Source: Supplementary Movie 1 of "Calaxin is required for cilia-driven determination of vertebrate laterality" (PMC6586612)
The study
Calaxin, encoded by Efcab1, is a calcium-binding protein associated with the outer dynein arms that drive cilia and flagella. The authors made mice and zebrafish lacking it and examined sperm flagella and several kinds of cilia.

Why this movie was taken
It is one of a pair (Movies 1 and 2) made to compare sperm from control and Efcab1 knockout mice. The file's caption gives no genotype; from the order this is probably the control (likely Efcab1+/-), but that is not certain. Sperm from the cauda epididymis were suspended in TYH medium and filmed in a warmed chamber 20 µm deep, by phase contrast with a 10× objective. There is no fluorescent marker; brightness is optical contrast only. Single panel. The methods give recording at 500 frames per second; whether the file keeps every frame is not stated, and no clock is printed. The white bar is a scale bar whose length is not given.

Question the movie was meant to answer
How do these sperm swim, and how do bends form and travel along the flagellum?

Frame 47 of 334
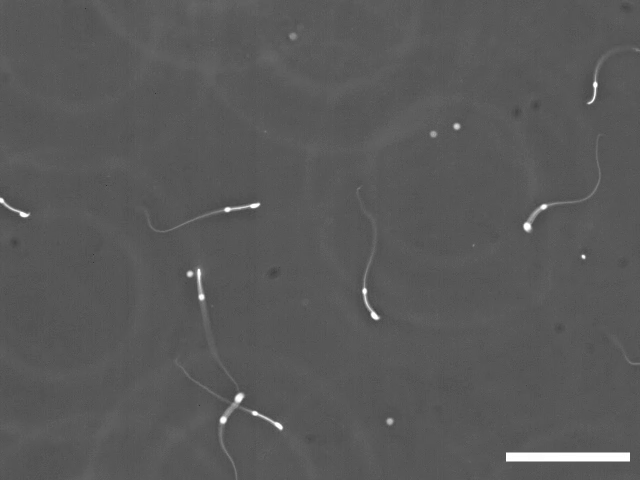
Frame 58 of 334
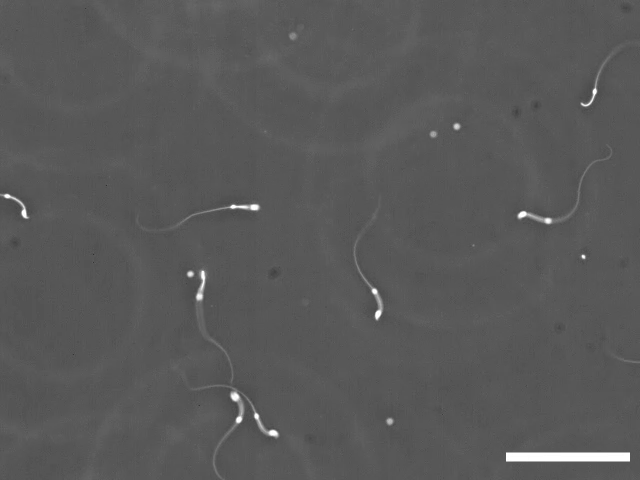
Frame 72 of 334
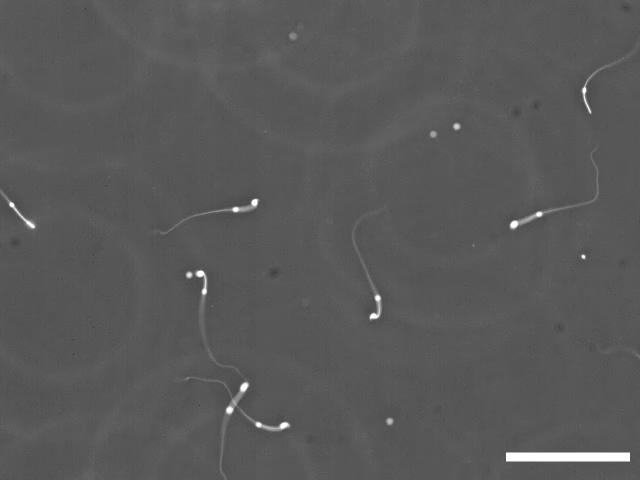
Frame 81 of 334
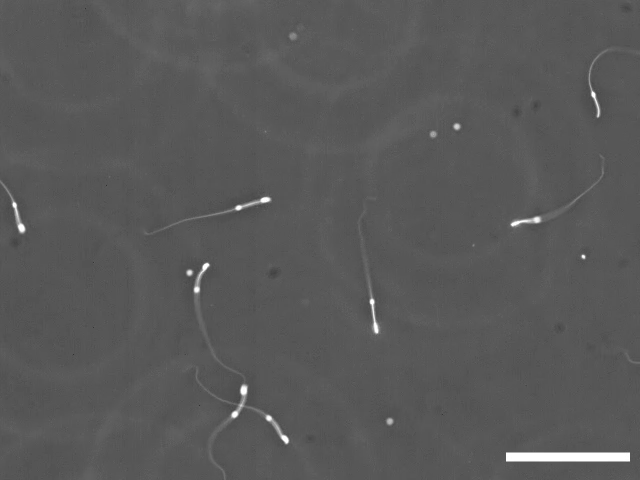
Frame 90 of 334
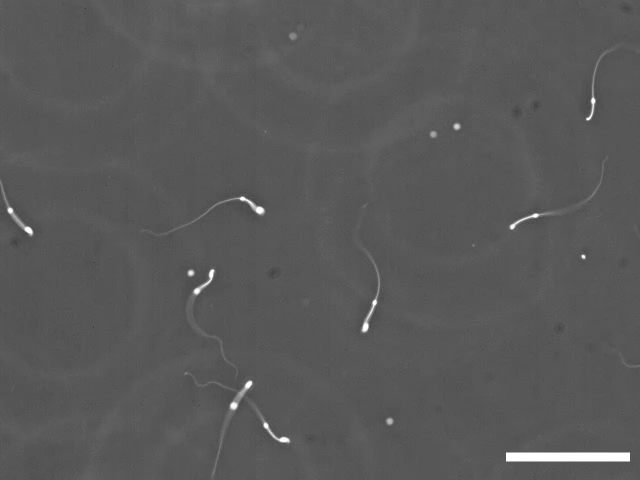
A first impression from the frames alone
The brief half of the beat is nearly constant while the held half varies, so the hold sets the period. By the frame-by-frame notes, the brief phase lasts about 6-10 frames in several headed cells, whereas the opposite hook is held from about 12 to more than 40 frames, and varies even within one cell (lower crossing about 29, then about 17). A sinusoidal oscillator should stretch or shrink both halves together. A fixed reverse phase after a variable wait looks more like a relaxation oscillator or a triggered event. That one axonemal side waits for a trigger and the other fires a stereotyped stroke is inference. Calaxin binding calcium at the outer arms makes the hold a plausible thing to compare in the knockout, but nothing here tests that.

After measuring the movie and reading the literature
Sperm beat: fixed short stroke, variable hold
In five swimming mouse sperm of one movie, the brief backward bend at the base of the tail lasted 6 to 10.5 frames in all 34 beats measured, while the opposite hooked bend was held for 12 to 48 frames, so slow and fast beats differed mainly in the length of the hold.

What could not be tested comes first: cause, calcium and true genotype. There is one movie per presumed genotype, no label, and no 3D roll angle. What follows is about timing only.

Each beat bends the midpiece into a hook, then briefly the other way. The first reader noted that the brief bend takes a fixed time while the hook is held for a variable time. I tracked the head and the bright spot at the far end of the midpiece and measured the signed bow between them.

In Movie 1 this holds in 5 of 5 cells that could be measured. All 34 brief bends lasted 6.2-10.5 frames (8.4±1.1); their holds lasted 12-48 (21.9±9.6). In the left-middle cell, holds of 14.5 to 41 frames were followed by briefs of 8.7-10.5. The brief phase barely lengthens with period (slope 0.10, interval 0.02-0.21); an offset sinusoid through the same code gives 1.14.

Some measurements are less kind. Swings of midpiece direction show the split clearly in only 1 of 5 cells, and in the upper and right cells many short beats look nearly symmetric. Moving the zero level widens the intervals. The central sperm flips nearly every beat and had to be left out.

Rolling does not explain the main effect in the right-hand cell, which stays largely face-on from about frame 146 and shows the split. There the head hook points into the held bend, so its hold is pro-hook; the other cells were not checked.

Longer holds end in a shorter head-to-midpiece distance, that is a deeper hook (rank correlation -0.93), with unchanged release slope. This speaks against release at one fixed curvature, but in-plane peak bow shows no such trend, so it is not settled. A relaxation oscillator, a trigger, or a constant sliding rate with variable amplitude all remain open.

Movie 2, probably the knockout, repeats only half of the finding. Brief was shorter than hold in 20 of 20 pairs, and holds were longer than in Movie 1 (cell medians, p=0.005) with briefs not detectably different (p=0.53). But briefs ranged from 4.7 to 17.9 frames, relatively as variable as the holds (CV 0.34 against 0.29). "Nearly constant" is therefore claimed for Movie 1 alone.

The source paper reports transient arrest of pro-hook bend propagation in the knockout and plots one trace per genotype, without half-beat durations. Ciona work shows a held principal bend when calaxin is inhibited at high calcium. What seems left as new is that the probable control also holds, variably, with a nearly fixed return swing; I did not find this in papers I could search.

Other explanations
1. Roll and projection (0.1). For: cells roll, and holds seen edge-on read as zero. Against: only constant-polarity epochs used; the right-hand cell stays largely face-on from about frame 146 with holds of 12-27 and briefs of 8.1-10.0. Two long left-middle holds contain a dip; dropping them leaves CV 0.44 against 0.12. No 3D data, so not fully excluded. 
2. Static bend plus ordinary sinusoid (0.05): predicts slope near 1; control 1.14, data 0.10. The weak agreement of midpiece direction (1 of 5 cells) keeps part of this alive for the short, nearly symmetric beats of the upper and right cells. 
3. Selection (0.1): epochs were drawn by eye after seeing traces, though not by duration; phases that never cross zero are missed. 
4. Part-whole coupling: hold-period correlation is partly arithmetic, so only the variance split and the brief-on-period slope are used. 
5. Constant sliding rate with variable amplitude instead of a trigger (0.35): longer hold, deeper hook fits it. 
6. Wall or tail contact in a 20 µm chamber prolonging holds (0.15 as contributor): not tested.

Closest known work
Nearest, opened: PMC6586612 (source), which names pro-hook arrest in the knockout. Left as new: in the probable control too, the held phase is variable and the short phase nearly constant (34 pairs, 5 cells). 
PMC10061002 (opened at passages): Ciona models with calaxin inhibited at high calcium hold the principal bend up to 325 ms and fail to form the next reverse bend; same held phase, no beat-to-beat statistics. 
PMC4354980 (opened at passages): asymmetric mouse beats and rolling tied to the beat; no half-beat durations in passages read. 
PMC6023239 (opened at passages): alternating roll direction; no half-beat timing found. 
PMC7616081 (opened at passages): Chlamydomonas interbeat intervals fluctuate and waveform noise depends on phase; different cell and measure. 
PMC8159377 (opened at passages): tethered mouse sperm, whole-cycle times only in passages read. 
PMC10063217 (opened at passages): hysteretic curvature-threshold model; unequal thresholds suggested as an extension. 
PMC5680276 (abstract only): temporal asymmetry through a second harmonic in human sperm.

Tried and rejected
Zero-crossing pairing for the central sperm (rolls nearly every beat). Head-to-midpiece-end distance alone as a clock (dips in both bends, gaps 4-37 frames). First Movie 2 tracking returned nothing, redone from seeds. Two Movie 2 tracks merged onto one cell after crossing; they are duplicated in the half-width table of a check, so its Movie 2 values are not relied on, and neither is in the 20 pairs. Movie 2 cells whose brief excursion never crosses zero (such as 7 and 13) are not counted; cell 7 shows one brief excursion, near frame 415. No bootstrap interval was computed for the Movie 2 slope (0.18). Not possible here: labelled genotypes, set calcium, 3D roll angle.

